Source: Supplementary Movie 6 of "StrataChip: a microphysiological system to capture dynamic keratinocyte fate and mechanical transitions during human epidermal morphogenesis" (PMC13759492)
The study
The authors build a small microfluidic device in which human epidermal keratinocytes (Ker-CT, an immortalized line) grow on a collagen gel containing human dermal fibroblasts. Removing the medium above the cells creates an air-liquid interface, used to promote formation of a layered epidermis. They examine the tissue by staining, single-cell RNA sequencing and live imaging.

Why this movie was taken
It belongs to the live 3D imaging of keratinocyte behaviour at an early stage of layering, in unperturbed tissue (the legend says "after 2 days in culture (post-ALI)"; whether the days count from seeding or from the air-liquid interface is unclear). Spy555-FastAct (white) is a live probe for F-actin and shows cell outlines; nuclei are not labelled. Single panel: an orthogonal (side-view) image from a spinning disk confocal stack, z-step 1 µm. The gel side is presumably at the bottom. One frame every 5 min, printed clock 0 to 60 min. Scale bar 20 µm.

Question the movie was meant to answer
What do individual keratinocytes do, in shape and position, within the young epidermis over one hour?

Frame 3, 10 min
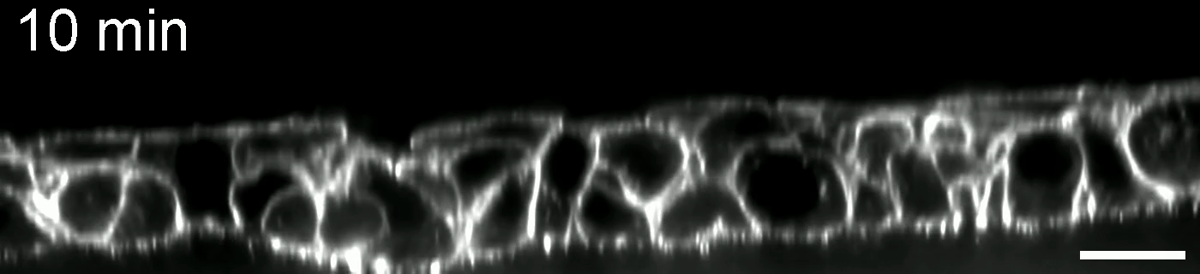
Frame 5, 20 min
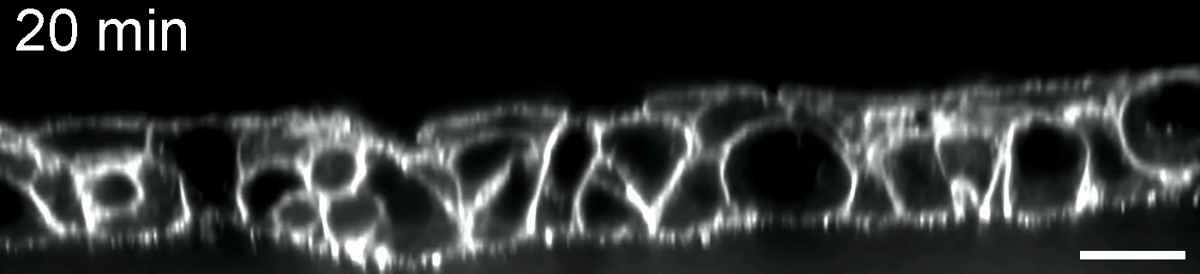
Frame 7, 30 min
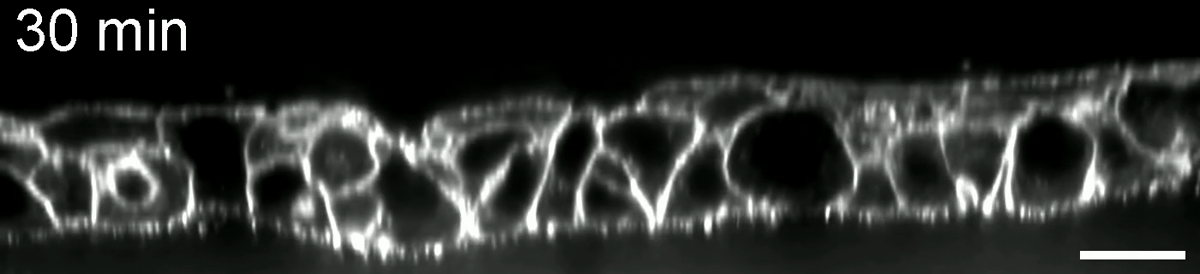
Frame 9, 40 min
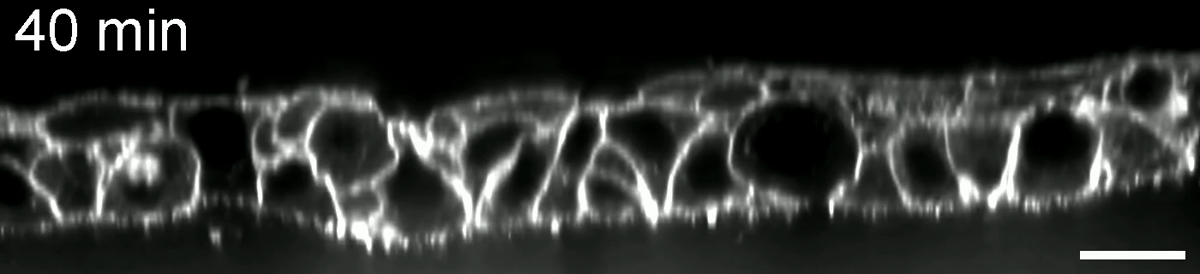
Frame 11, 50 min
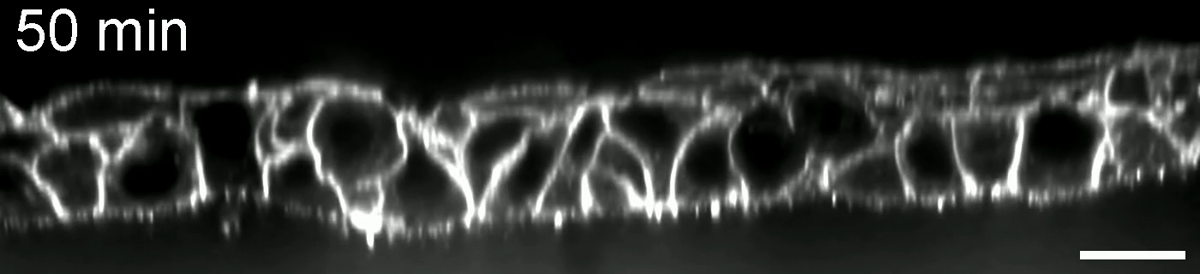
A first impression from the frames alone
Tilted division under confinement places one daughter off the gel within 10-15 min, although the mitotic cell was wider than tall. Seen: the cell rounds up, stays about 25 µm wide and roughly 18-19 µm tall, furrows at 45 min, and leaves one daughter spreading on the gel and one rounded under the roof with no visible foot at 60 min. Known: long-axis rules predict division along the longest axis, here nearly parallel to the gel. Inference: the tilt and its later steepening (about 20° to 25-30°) may come from forces after furrowing, such as the roof, the neighbour below and uneven basal grip, rather than from the spindle alone. This route to a suprabasal position needs no prior delamination. Fate is unmarked, and the third dimension of the cell is not seen here.

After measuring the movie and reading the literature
Tilted division lifts one daughter skin cell
In one filmed division, a rounded human skin cell sitting on the gel split at a tilt, so that one daughter kept nearly all of the grip on the gel and the other ended up above a neighbouring cell; the authors show this same event, and similar tilted divisions are known from mouse skin.

This is one division (n = 1 of 1 recognised). The tests that would settle its cause, a spindle angle, the cell's depth and interphase shape, a fate marker and a second event, cannot be run on these files. The test of 'wider than tall' came out against the claim.

A large keratinocyte on the gel rounds up, shows no furrow at 40 min and a deep tilted one at 45 min, and leaves one daughter on the gel and one beneath the roof. The authors report this event in the text and Fig. 4b legend, and Movie 7 reconstructs it.

In the section the mother is about 25-26 by 20-22.5 µm without consistent tilt. In the 3D side silhouette it is nearly round, aspect ratio 1.04-1.06, also after trimming the cap under the roof, and its weak axis leans toward the later division at 35-40 min. It cannot be said to break a long-axis rule, which in epidermis concerns the interphase axis.

The later steepening is weaker than first reported. Repeated fits give 31, 26, 32 and 37 degrees at 45, 50, 55 and 60 min, with overlapping ranges at 45 and 60. The silhouettes rise from 20 to 39 degrees between 50 and 60 min, but the red surface gains a lobe at 60 min. Some rotation is plausible, not established.

Loss of contact is better supported. The upper daughter's lowest point stays 3.5-4 µm above the lower daughter's at 50-55 min and 7 µm at 60 min; a spike at 55 min disappears. A thin foot could be missed.

The lower daughter occupies nearly all of the mother's footprint (16.2 against 17.3 µm). The right neighbour widens from 7.4 to 12.6 µm at 6 µm height between 40 and 45 min, but only from 12.2 to 14.3 µm near the gel, and its area was already growing slowly. It may fill vacated space rather than push.

The best reading is an oblique division that releases one daughter. In mouse, daughters that lose contact turn toward perpendicular, and oblique divisions deliver suprabasal daughters in adult paw and tail. Oblique mitoses are known in human skin equivalents. What is left as new is one live human example with footprint inheritance and neighbour broadening. No second division was recognised in Movies 2, 3 or 5. The deciding test is spindle angle each minute, with basal footprints of all neighbours, over many divisions.

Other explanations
(1) Spindle already tilted before furrowing, with little later rotation. FOR: 31 deg (23-35) when first seen, weak 3D axis leaning the same way at 35-40 min. AGAINST: section outline shows no tilt; 50 to 60 min rises. About 0.6; not exclusive of some later rotation. Not testable without a spindle marker.

(2) Neighbour actively wedges the daughter up. FOR: +5 µm width at 6 µm height when the furrow appears. AGAINST: only +2 µm near the gel, slow area growth before furrowing, order unresolved; it may passively fill vacated space. About 0.15.

(3) Apparent rotation from moving section plane, fit or segmentation error. FOR: overlapping ranges at 45 and 60 min, red lobe at 60 min in Movie 7, upward drift. AGAINST: same direction from 50 to 60 min in both views. About 0.3 for the steepening; under 0.05 for the tilted division itself.

(4) Upper daughter keeps a thin foot and returns. FOR: spike at 55 min. AGAINST: 7.3 µm gap at 60 min. About 0.15; movie ends too early.

(5) Confinement breaks the long-axis rule. AGAINST: nearly round cell in 3D; the rule concerns the interphase axis, not measurable here. About 0.05.

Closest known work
NEAREST: PMC6959978 (opened). SAME: live basal keratinocytes; oblique divisions reorient within an hour; loss of basal contact goes with perpendicular turning, an endfoot with return. DIFFERS: mouse embryo, many divisions, nuclear label. Left as new here: one human example on a gel, with footprint inheritance and neighbour broadening.
PMC5033459 (opened). SAME: oblique divisions (20-70 deg) place the upper daughter suprabasally; mean 28.5 deg in tail scale. DIFFERS: adult mouse, nuclei only.
PMC6592681 (opened). SAME: geometry steers basal division angle. DIFFERS: interphase axis, mouse.
PMC4783901 (opened). SAME: oblique mitoses (10-20%) in human skin equivalents. DIFFERS: angles from fixed tissue, mostly 45-70 deg.
PMC8163813 (opened). SAME: stratification. DIFFERS: argues division angle need not set it.
PMC12324399 (opened). SAME: neighbours rearrange basally around mitosis. DIFFERS: intestinal organoid, daughters reinsert.
PMC4696517 (abstract only). SAME: confined mitotic cells escape upward. DIFFERS: MDCK, both daughters return.

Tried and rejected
Mother/daughter watershed leaked. First gel line unstable. First Movie 7 mask lost shaded parts, a rerun crashed, final masks checked by overlay. Neighbour widths on an interpolated gel line replaced by a check. Interior contrast stretch for a spindle or plate: none identifiable. Mitosis search in Movie 2 by elongated nuclei and by eye: none usable, without a positive control. My first version called the start 'shallow' and unusual against mouse data; dropped, because the 45 min range of 23-35 deg straddles the 30 deg bin and is a single-section angle. Movie 5 examined: delamination, no division seen in the frames shown.

